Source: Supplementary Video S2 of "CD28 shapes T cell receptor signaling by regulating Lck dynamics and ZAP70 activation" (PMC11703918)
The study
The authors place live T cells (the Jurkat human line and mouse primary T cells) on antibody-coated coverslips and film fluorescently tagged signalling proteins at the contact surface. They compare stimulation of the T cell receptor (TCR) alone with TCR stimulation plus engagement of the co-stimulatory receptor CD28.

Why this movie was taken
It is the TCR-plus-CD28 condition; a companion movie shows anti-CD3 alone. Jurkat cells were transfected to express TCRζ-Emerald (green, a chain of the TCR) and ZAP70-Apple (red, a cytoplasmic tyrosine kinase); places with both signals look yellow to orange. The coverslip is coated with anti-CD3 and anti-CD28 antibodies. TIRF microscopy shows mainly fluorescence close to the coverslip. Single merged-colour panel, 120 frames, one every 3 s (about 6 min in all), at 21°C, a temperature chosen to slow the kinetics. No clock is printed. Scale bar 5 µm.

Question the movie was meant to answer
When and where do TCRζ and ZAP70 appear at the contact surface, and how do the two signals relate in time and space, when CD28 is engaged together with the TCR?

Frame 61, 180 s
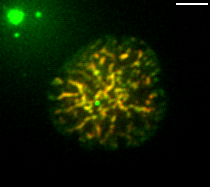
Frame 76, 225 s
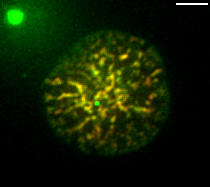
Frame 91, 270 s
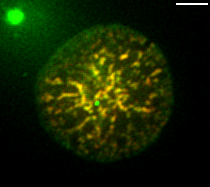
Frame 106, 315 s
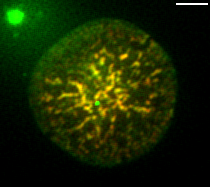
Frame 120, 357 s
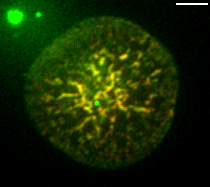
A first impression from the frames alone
TCRζ arrives late at the centre in spots and haze with little matching ZAP70, possibly focused receptor delivery. Seen: one site on the upper-left strand becomes TCRζ-bright from about 150-156 s and stays so. Other TCRζ-dominated spots appear nearby, for example beside an upper patch at about 294-306 s and below the strand at 357 s, and the membrane between strands there becomes more TCRζ-rich by 345-357 s. Established: T cells hold TCR in recycling endosomes near the centrosome, which can polarise to the contact. Inference: the cell may be bringing this compartment close to the coverslip within minutes. ZAP70 would stay low because the receptor is still in vesicles or not yet phosphorylated. Glow from the neighbouring cell could add a gradient but does not readily explain discrete new spots. Membrane lying closer to the glass should raise both proteins.

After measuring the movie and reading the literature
Late receptor cloud grows without its kinase
In the one cell filmed with both antibodies, a fixed spot in the contact starts gaining T cell receptor signal about two and a half minutes in and widens over three minutes into a cloud several micrometres across, while the partner kinase ZAP70 there hardly rises; where the extra receptor comes from is untested.

The source of the extra receptor is untested: these movies carry no centrosome, endosome, fusion or depth marker, and a search for mobile vesicles gave no green-specific signal. What follows separates what is seen from that.

Seen, in the single cell filmed on anti-CD3 plus anti-CD28: most of the contact holds TCRζ and ZAP70 on the same strands at a steady ratio (r = 0.95). At one place TCRζ begins to rise at about 150 s, first on an existing strand, then around it and in the membrane between strands. In the dimmest pixels green goes from 55 to 89 while red stays at 48-63. Measured as disc minus ring on raw data, the site's green gain beats all 15 other interior positions at all four times tested, ending at 18.8 against at most 3.3. All five spots examined, chosen because they brightened, gain green with little red. The cloud keeps its centre while its fitted width grows from about 0.5 to about 2 µm. Neighbour glow and saturation are too small to explain it.

Against a pure receptor gain, red at the site dips slightly relative to its surroundings, just outside the null range early. Early width fits are weak.

Inferred, at about even odds: an internal TCRζ store, probably the recycling compartment by the centrosome, comes within reach of the TIRF field. Others filmed endosomal CD3ζ reaching the synapse late from that compartment, and the authors' laboratory saw vesicles arrive after microclusters form. Membrane approach alone should have raised ZAP70. Uptake of spent receptor would not itself add TCRζ, though it may contribute. Insertion at one exit site followed by spreading is allowed, not shown.

The companion anti-CD3 cell has a weaker late TCRζ gain near the centre, above 95 null positions in two of three windows, at a site chosen afterwards, and mixed with marked ZAP70 loss. A CD28-knockout mouse cell in Figure 4D also shows TCRζ-rich, ZAP70-poor central patches, without timing. Nothing here ties the effect to CD28, and no general claim beyond these cells is made.

The paper follows single clusters and does not report this in the text read; its projection of this cell hides the timing. TCRζ-rich centres in Figure 3A and late Lck-rich central spots in Figure 5A pass unremarked in the legends. What remains new beyond PMC6255827 is small: little added ZAP70 and a measured widening, in one cell.

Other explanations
(1) Local uptake of engaged receptor, with ZAP70 shed, about 20%. For: central ZAP70 falls in S1; red is slightly low at the S2 site relative to its ring. Against: uptake alone does not add TCRζ, and S2 green rises 55 to 89 in gaps.
(2) Surface TCRζ without ZAP70 gathering laterally, about 15%. For: gaps brighten. Against: spread is outward from a fixed centre, no inward front in the fits; single receptors cannot be seen.
(3) Membrane or cell body nearing the glass as sole cause, about 10%. Against: gap red stays 48-63, disc red is not raised. Caveat: ZAP70 may be excluded by an organelle there, which merges with the leading explanation.
(4) Neighbour glow, bleaching, saturation or scaling, about 5%. Against: glow rise about 1-2 levels; 0 of 15 other centres match; little saturation.

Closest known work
NEAREST: PMC6255827 (PRL-1; passages opened). Same: Jurkat, endosomal CD3ζ delivered later to the synapse from the pericentriolar compartment, and CD3ζ vesicles seen by TIRF on anti-CD3 + anti-CD28 (plus ICAM-1). Different: no ZAP70 channel, no measured widening. LEFT AS NEW: only that, in one cell, the added TCRζ comes with little ZAP70 and widens measurably from a fixed point.

PMC5964120 (LAT; opened): vesicles reach the contact after microclusters, with the MTOC. Same order and laboratory; cargo LAT.
PMC5913236 (opened): TCRζ subsynaptic endosomes by TIRF on the same antibodies, fixed at 10 min; no ZAP70 comparison in the passages read.
PMC6336795 (opened): TCRζ-ZAP70 kinetics at microclusters; no late central pool in the passages read.
PMC6616304, PMC7870797 (reviews; opened): TCRζ stores polarise; pTCRζ endosomes exist, with ZAP70 in a pericentrosomal pool under HIV Nef, so ZAP70-poor is not universal.
Das 2004 and Soares 2013 known only through the reviews.

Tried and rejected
Neighbour glow: rejected, 0 of 15 other centres match and the fitted glow is small. ZAP70 loss or red bleaching as the whole cause in S2: rejected, raw green alone grows; a small relative red dip remains. Saturation: rejected. Mobile vesicles by temporal fluctuation: came out against, not green-specific. CD28 specificity: not supported. Raw red Gaussian fits wandered or hit bounds and are treated as no cloud. S1 early window (f80-86) within the null.

